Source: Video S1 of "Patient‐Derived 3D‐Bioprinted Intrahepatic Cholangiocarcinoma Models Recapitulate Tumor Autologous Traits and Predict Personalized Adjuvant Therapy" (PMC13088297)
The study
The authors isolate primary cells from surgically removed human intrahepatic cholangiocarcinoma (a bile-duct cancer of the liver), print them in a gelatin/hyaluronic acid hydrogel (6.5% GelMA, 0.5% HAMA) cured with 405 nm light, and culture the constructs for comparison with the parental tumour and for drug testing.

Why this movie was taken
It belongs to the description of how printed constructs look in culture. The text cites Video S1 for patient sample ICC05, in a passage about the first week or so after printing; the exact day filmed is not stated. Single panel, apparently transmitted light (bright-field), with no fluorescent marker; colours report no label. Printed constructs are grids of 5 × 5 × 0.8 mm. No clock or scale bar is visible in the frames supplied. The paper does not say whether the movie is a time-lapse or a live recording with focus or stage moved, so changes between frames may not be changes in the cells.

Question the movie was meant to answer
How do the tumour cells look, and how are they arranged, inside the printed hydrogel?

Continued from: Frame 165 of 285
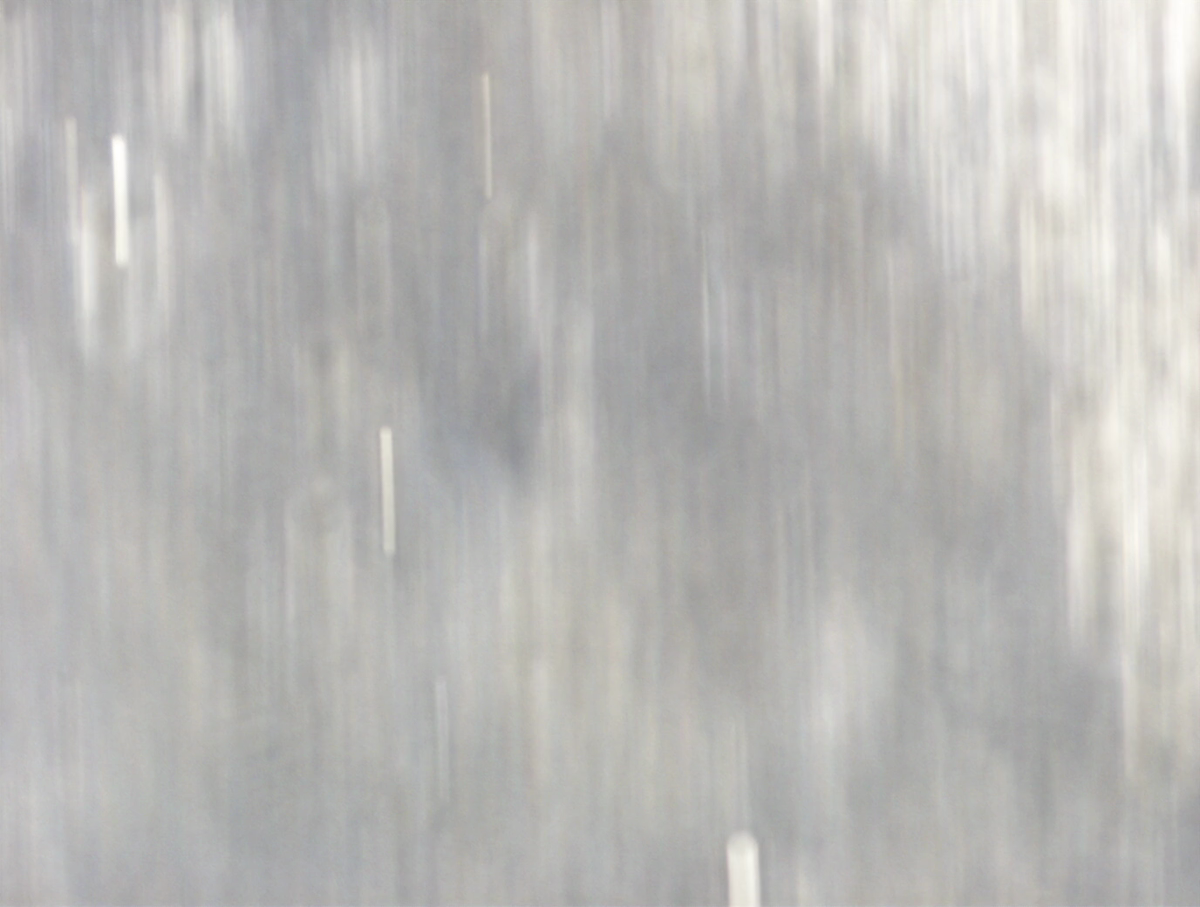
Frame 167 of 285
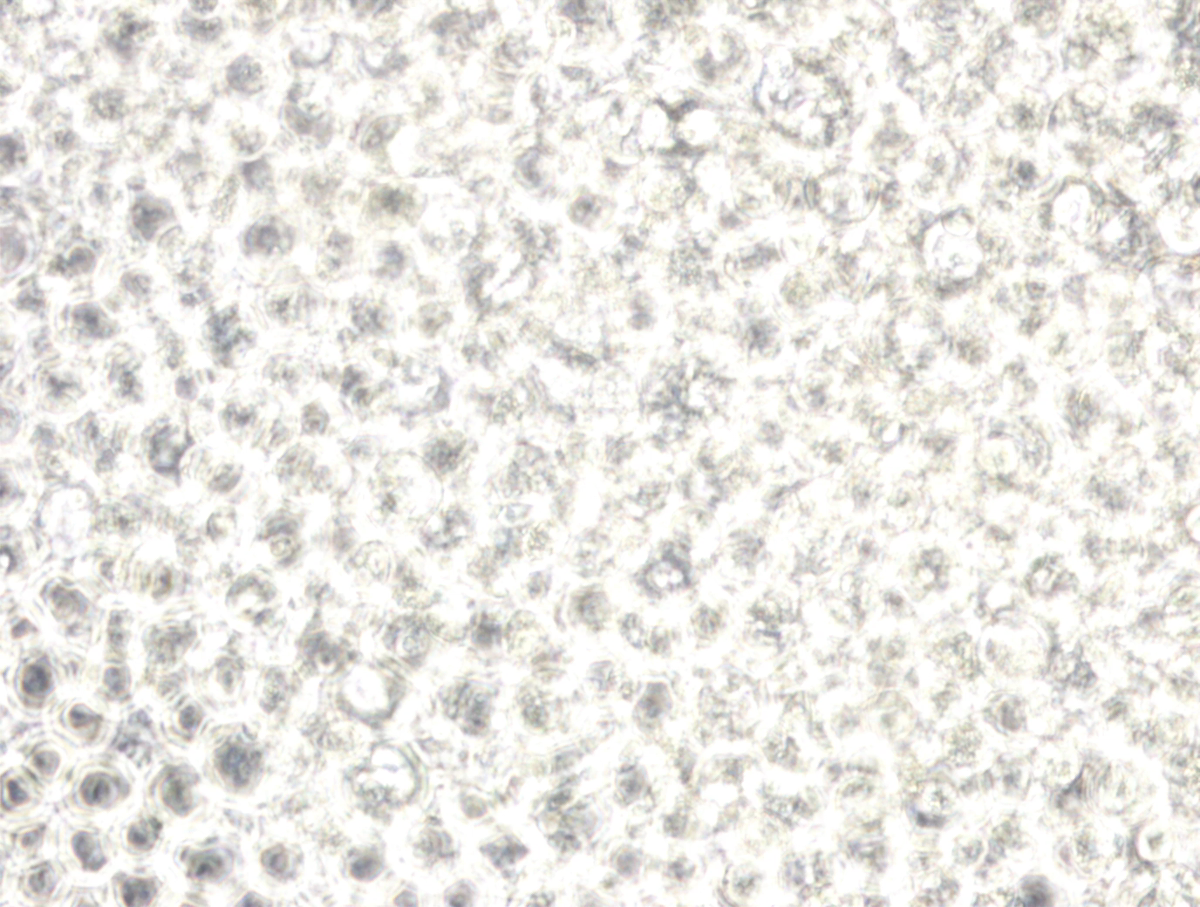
The tumour cells have not filled the gap; the view jumps from a sparse zone, with a packed margin at its flank, into the crowded interior within one frame, far faster than growth or migration. The sparse zone is one already seen at the start of the movie, now about four times larger, so the second dark interval was another change of objective, and the cells have not swollen.

In the sparse zone, isolated round cells come into focus at clearly different depths, as expected if gel suspends them; a layer settled on one surface would focus together. One cell has a granular, refractile body drawn out into a tapering process at each end. It is one of the spindle-shaped cells noticed earlier, so at least this one is a cell with processes and not a fibre or scratch, whether stromal or tumour. The brightest streaks resolve into smooth, featureless spheres, more like droplets or bubbles, so the wide streak I suggested might be an aggregate or swollen cell was probably one of these.

The interior repeats the mottled, touching round cells, with larger bodies enclosing pale compartments among them, perhaps vacuolated cells or small aggregates. Near-saturation and blur prevent choosing, and no definite lumens are resolved.

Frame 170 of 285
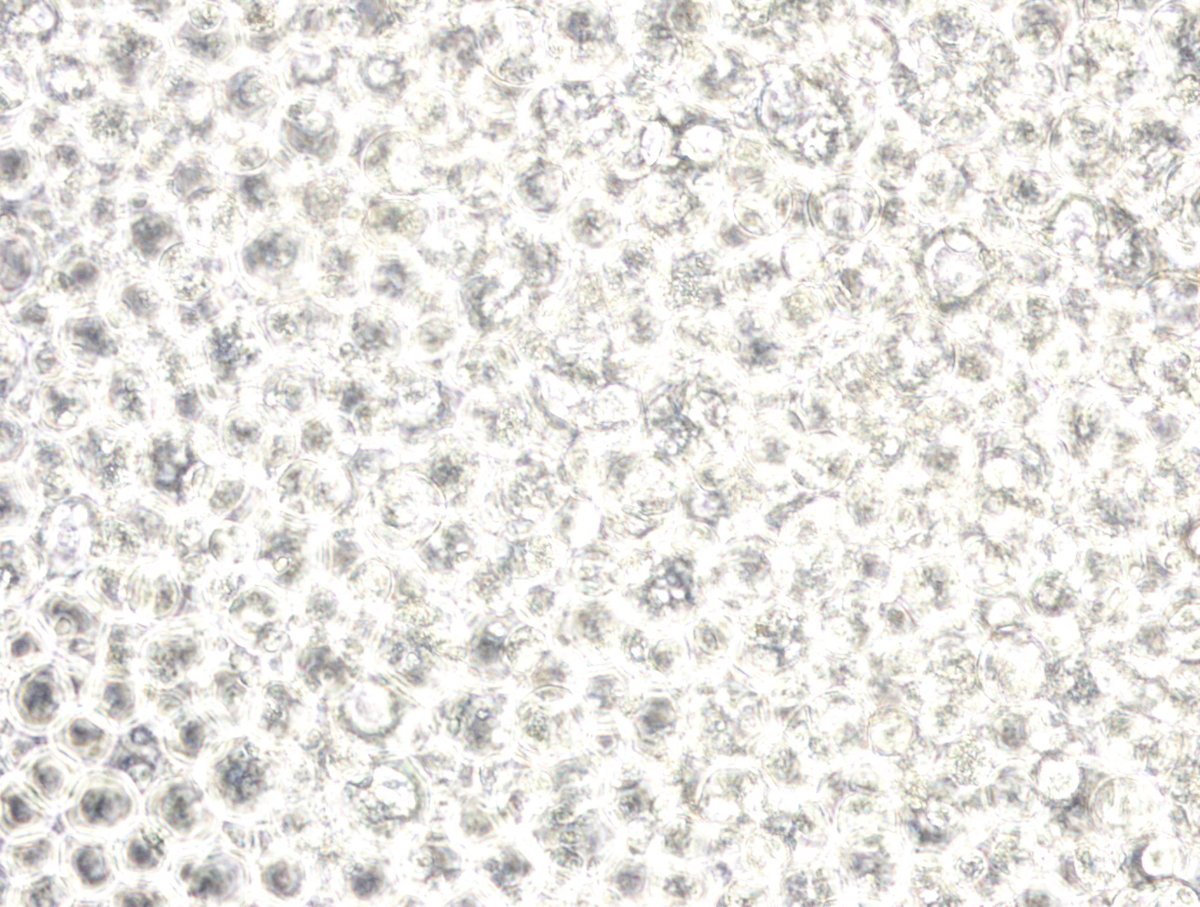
The tumour cells do not rearrange. The population shifts together by a fraction of a cell diameter and then stops, keeping the same neighbours, so the sudden gain in detail is mostly stage motion ending, and much of the earlier mottling proves to be granular texture inside closely packed, rounded cells.

That detail bears on the pale compartments. They occur in large thin-rimmed bodies but also in compact ones little larger than neighbouring single cells. In the smaller bodies, vacuoles, lipid or mucin are more likely than a cluster around a lumen; the largest could still be aggregates. Vacuolation may reflect secretory activity or stress, which this contrast cannot separate.

At one flank, cells fit together in a near-polygonal pattern, and a smudge between them resolves into tiny ringed bodies, probably apoptotic fragments, blebs or blood cells. The bright seams between cells are halos, partly saturated, so they prove neither junctions nor gel-filled gaps. No division, spreading or fusion is visible.

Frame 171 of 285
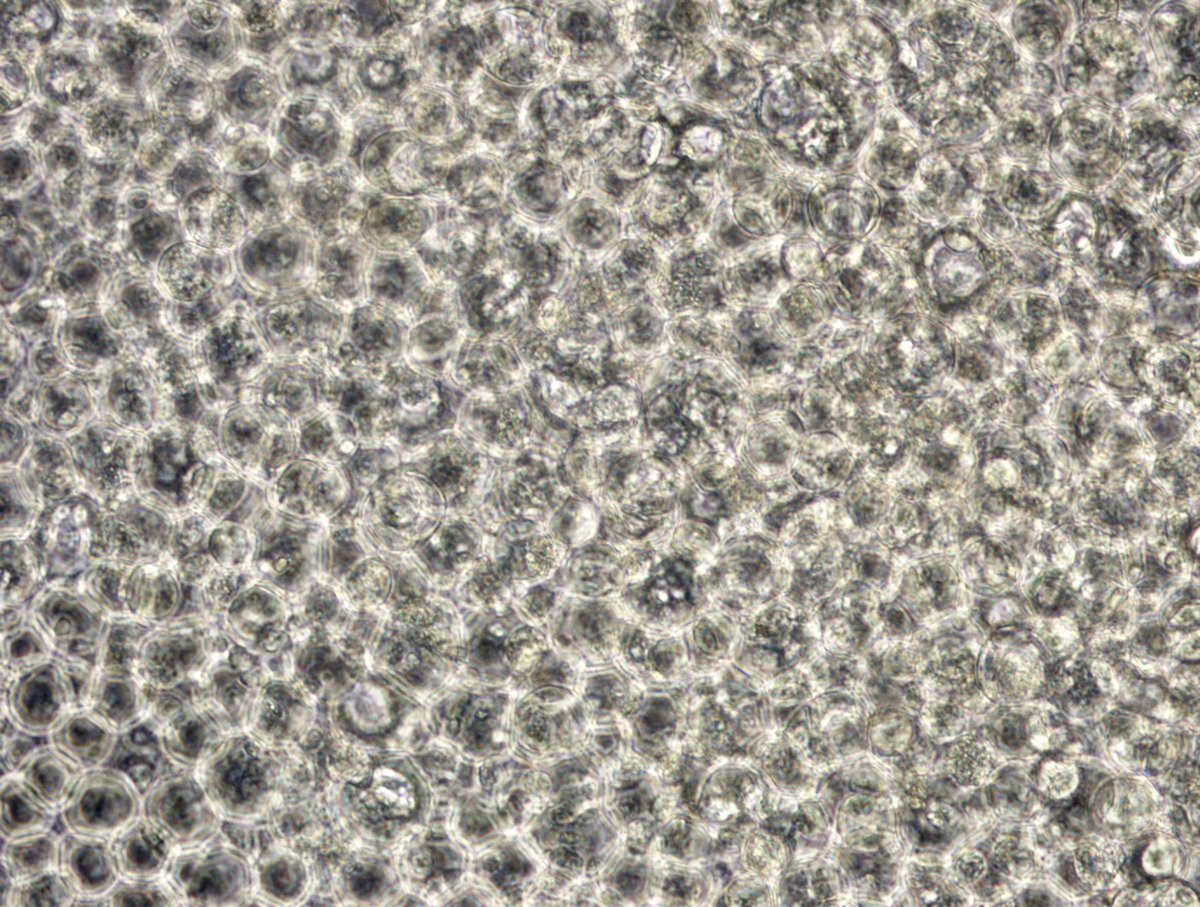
The tumour cells themselves have not changed: every recognisable body keeps its place and neighbours, while the exposure corrects within one frame and uncovers cells lost in the glare. The white spaces of the last note fill with rounded, granular cells, so this interior is almost continuously packed. Thin circular rims cross over neighbouring cells in many places, which supports stacking through depth. Toward the flank the rims meet edge to edge with little overlap, closer to a single layer.

The pale compartments now need sorting. Some were partly saturation: one large, apparently empty body contains fine granules. Others persist, including a dark, granular body holding several small, bright, round inclusions, probably vacuoles or lipid droplets, although a small cell cluster is possible. Such inclusions could reflect stress, secretion or stored lipid.

Even with this detail, no spread cells, ducts or definite lumens are resolved. The cells look crowded rather than organised into glands, but overlap could hide junctions, and viability remains untested.

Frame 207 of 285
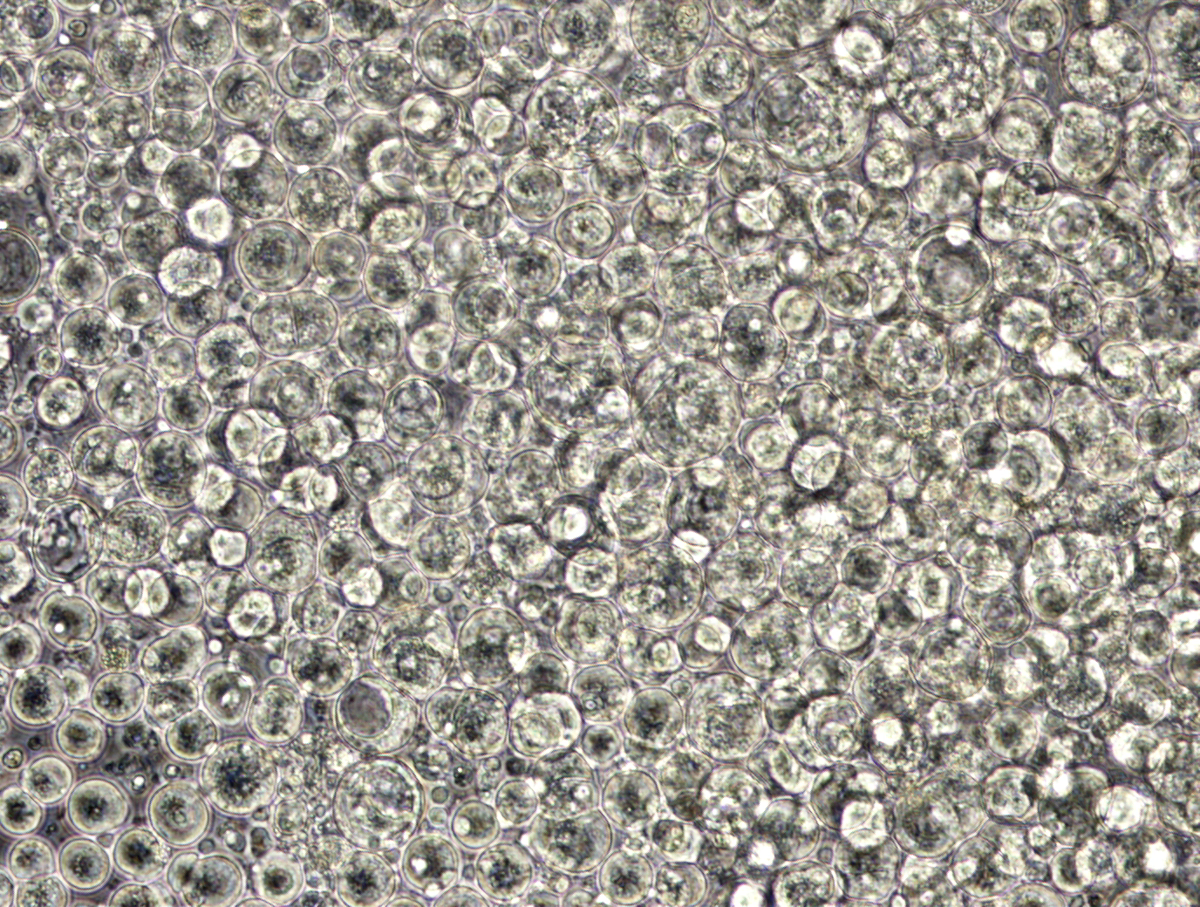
The tumour cells stay put while focus sweeps through them: they blur away, return to the earlier view, then resolve as separate rounded bodies with the same neighbours. At the flank, the near-polygonal array becomes round cells with narrow gaps, so its flat-sided outlines were largely defocus, and I overstated how continuously this population is packed. Rims still overlap in the interior, supporting partial stacking there.

Most cells contain coarse granules, probably organelles, lysosomes or lipid. The dark body whose bright inclusions I called persistent now looks mainly granular, so those were at least partly optical. Two other large bodies hold a smooth, nearly granule-free sphere, perhaps a swollen vacuole or droplet, suggesting secretion, stress or degeneration.

Some clear bodies meet along straight lines. These may be pressed cell contacts or overlapping edges, and no division is seen. Tiny vesicles and granular clumps between cells probably include blebs or fragments. Nothing spread or gland-like appears even in good focus, strengthening the reading of crowded, largely individual cells.

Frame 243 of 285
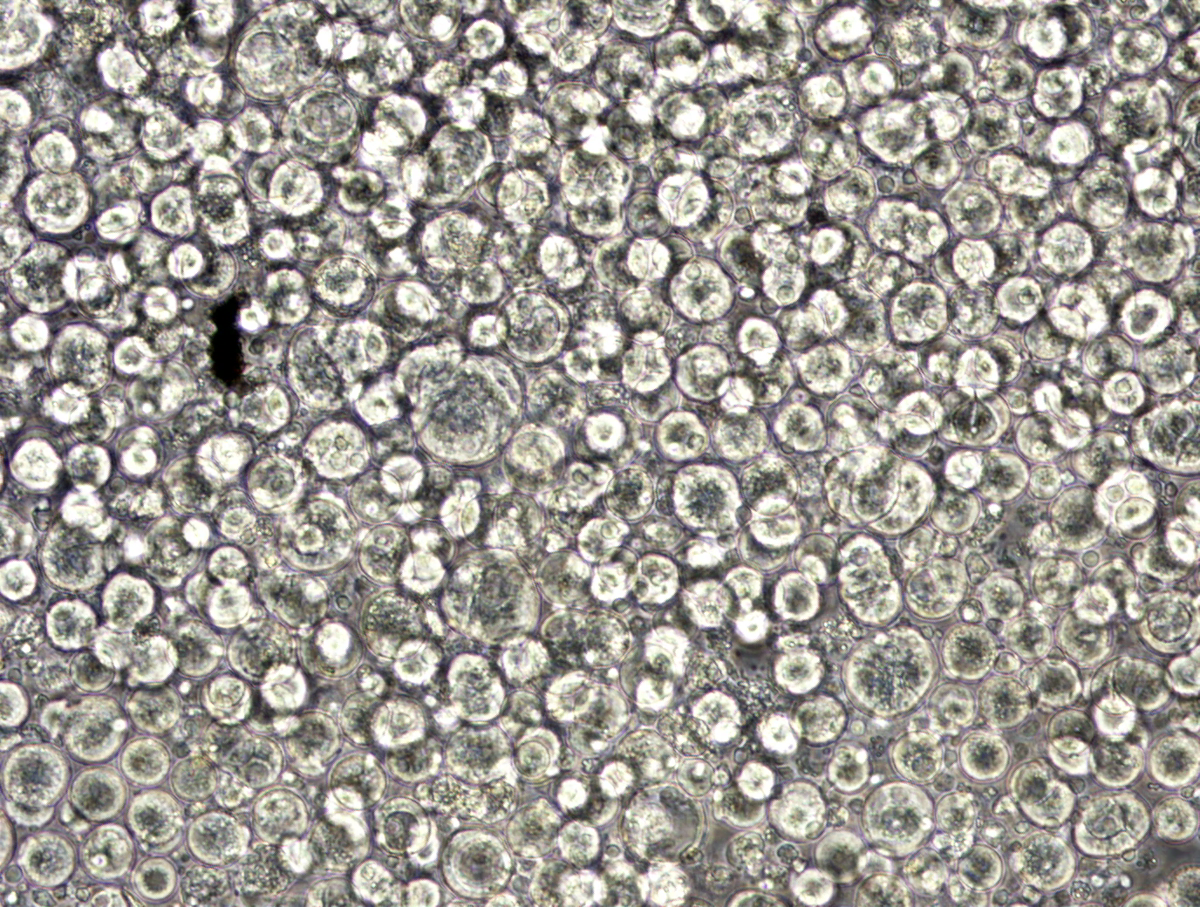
The tumour cells hold their neighbours while the stage carries the view past a gap in the packing to another crowded region, followed by a small refocus. Neither place is new. The gap is the edge of a sparse zone seen at the start, and the crowded cells are those around the same opaque black body, now about four times as large and still in the same arrangement. Nothing shows growth or migration between the three magnifications.

The cells are again rounded and granular, but many stand out as separate, refractile bodies. Brightly focused cells lie beside and over darker-centred ones, while the cells toward one flank are mostly dark-centred, so the packed layer probably slopes or changes thickness.

A few large bodies keep one smooth rim around granular contents, and others are lobed or hold several rounded compartments. They are the large bodies of this region seen closer, rather than a second sample of them, and still fit either small aggregates or vacuolated cells. Seams crossing some bright cells change contrast with focus and none separates, so overlapping edges are likelier than cytokinesis. The black body is irregular and unchanged throughout, probably debris or dense pigment and not a cell.

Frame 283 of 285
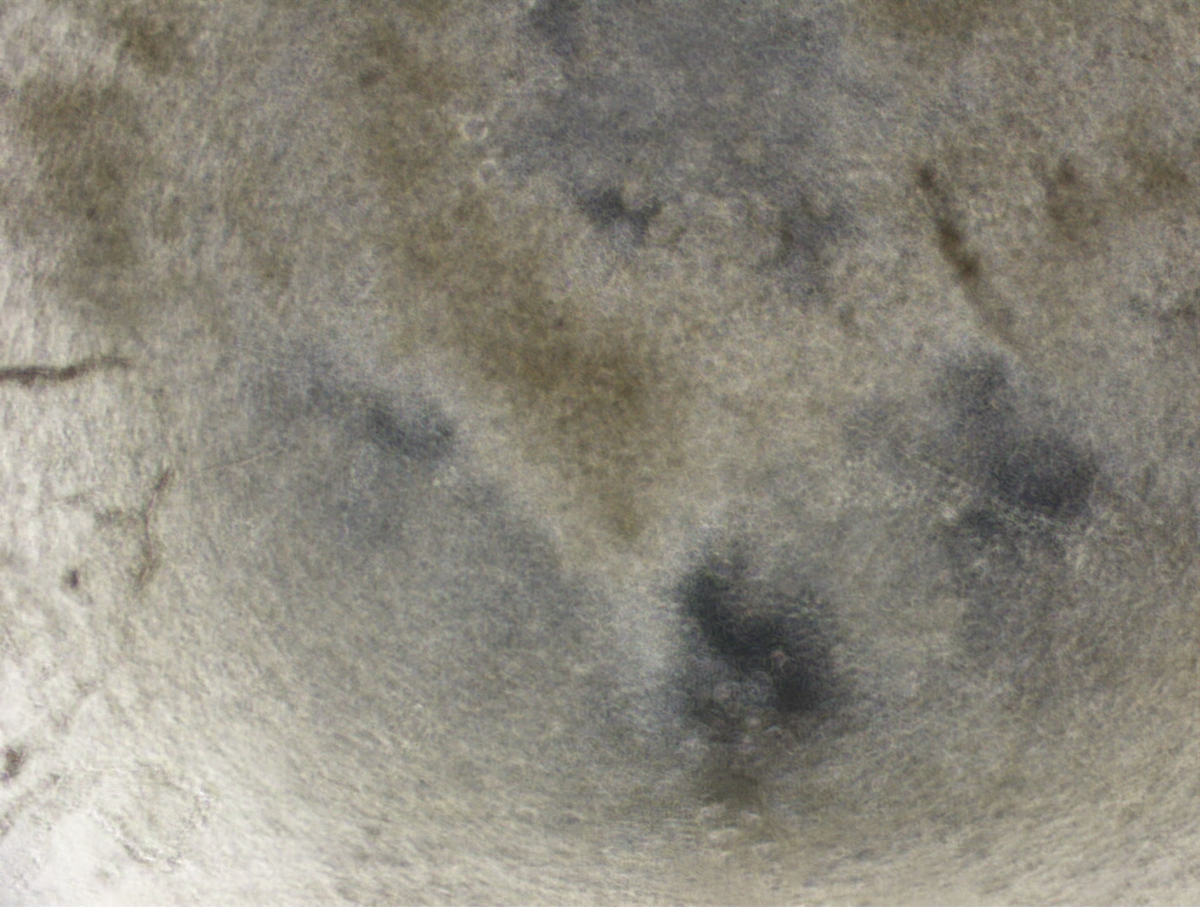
The tumour cells have not turned into this hazy mass. After fast travel and another run of black and saturated frames, the same population is back at much lower magnification, roughly 0.4 times that of the opening view. The dense tongue, the sparse zone along one flank and the dark notch beside its tip recur in the same arrangement. It stays unchanged through repeated exposure swings, with no visible growth, migration or matrix remodelling.

At this scale single cells are barely resolved. The fine grain over much of the field is about the size that packed, defocused cells should have, although gel texture may contribute. The brownish band is the thick, crowded interior of the tongue, and the greyer or darkest patches beside it are sparse zones, not denser aggregates or necrosis; similar patches farther out are probably also thinly populated. Crowding is thus patchy across the wider field.

No strand edge or pore of a printed grid is clear, so how these patches relate to the printed pattern stays unknown. Grain curving along one margin suggests a bent or flowed gel surface. The few dark threads, some branched, may be fibres, debris or scratches. They are not evidence of vessels, ducts or stromal outgrowth.

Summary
Printed tumour cells can survive in gelatin/hyaluronic acid gel if nutrients diffuse to them, and in general may spread or cluster there. This movie is a live survey of one region at four magnifications and shows no division, migration or fusion. Frames 1–59 show crowded, rounded cells thinning abruptly into sparse zones. After the first interruption (frames 60–82) the same cells return at twice the scale, and after the second (frames 160–165) at four times. The black body, margins and individual cells keep their relative positions throughout, so the larger cells of frames 121–249 are not growth. Overexposure hid cells in frames 83 and 167. Refocusing (frames 86–122, 171–207) revealed separate granular cells, partly stacked. Frame 283 shows the same tongue and sparse zones at about 0.4 times the opening scale: its brownish band is the crowded tongue, and the dark patches beside it are sparse zones.

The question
The movie answers partly. Frames 1, 122, 159 and 207 show that most cells are rounded, granular and individually outlined. They crowd into patches, nearly one layer thick at some margins and overlapping inside, with a minority of large, lobed or compartmented bodies. A few spindle-shaped cells with a process at each end lie in the sparse zone (frame 59; one again in frame 166). No ducts or definite lumens are resolved. Cells at different depths in the sparse zone (frame 166) favour suspension in gel, but this is not proven: no strand or pore of the printed grid is clear, even in frame 283, whereas another movie of the study, S3, shows them plainly. Because it is one region, repeated patterns are the same cells seen again, not independent examples. Tumour identity, viability, junctions and culture day remain unknown.

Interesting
Large, smooth-rimmed granular bodies lie among single cells, and some can be followed from frame 57 through frames 121 and 243. They could be compact aggregates, an early step toward organoids, or swollen, vacuolated cells. I am confident they are real, not of their nature. Movies S2 and S3 show far larger lobed structures, so these are at most a small-scale counterpart. Confocal imaging of nuclei, E-cadherin, EpCAM and mucin, with daily tracking, would decide.

Small, even-sized cells line one margin in near-hexagonal packing, while larger bodies gather elsewhere (frames 1, 159). The pattern is clear in this one region; settling or sorting before curing is a guess. Z-stacks of several constructs immediately after printing, with faster curing or altered bioink viscosity, would test it.

The spindle cells could be fibroblasts carried over from the tumour's stroma, which is abundant in cholangiocarcinoma (PMC9378822), or spreading tumour cells. That they are cells is fairly certain, their identity a guess. Staining for EpCAM or cytokeratin 19 against PDGFR-beta and alpha-smooth muscle actin would tell.

Tiny bodies collect beside the packed margin (frames 136, 159). They may be apoptotic fragments, blebs or blood cells. Annexin V/propidium iodide, cleaved caspase-3, CD45 and CD235a staining would separate cell death from carry-over, which matters for drug-testing baselines.

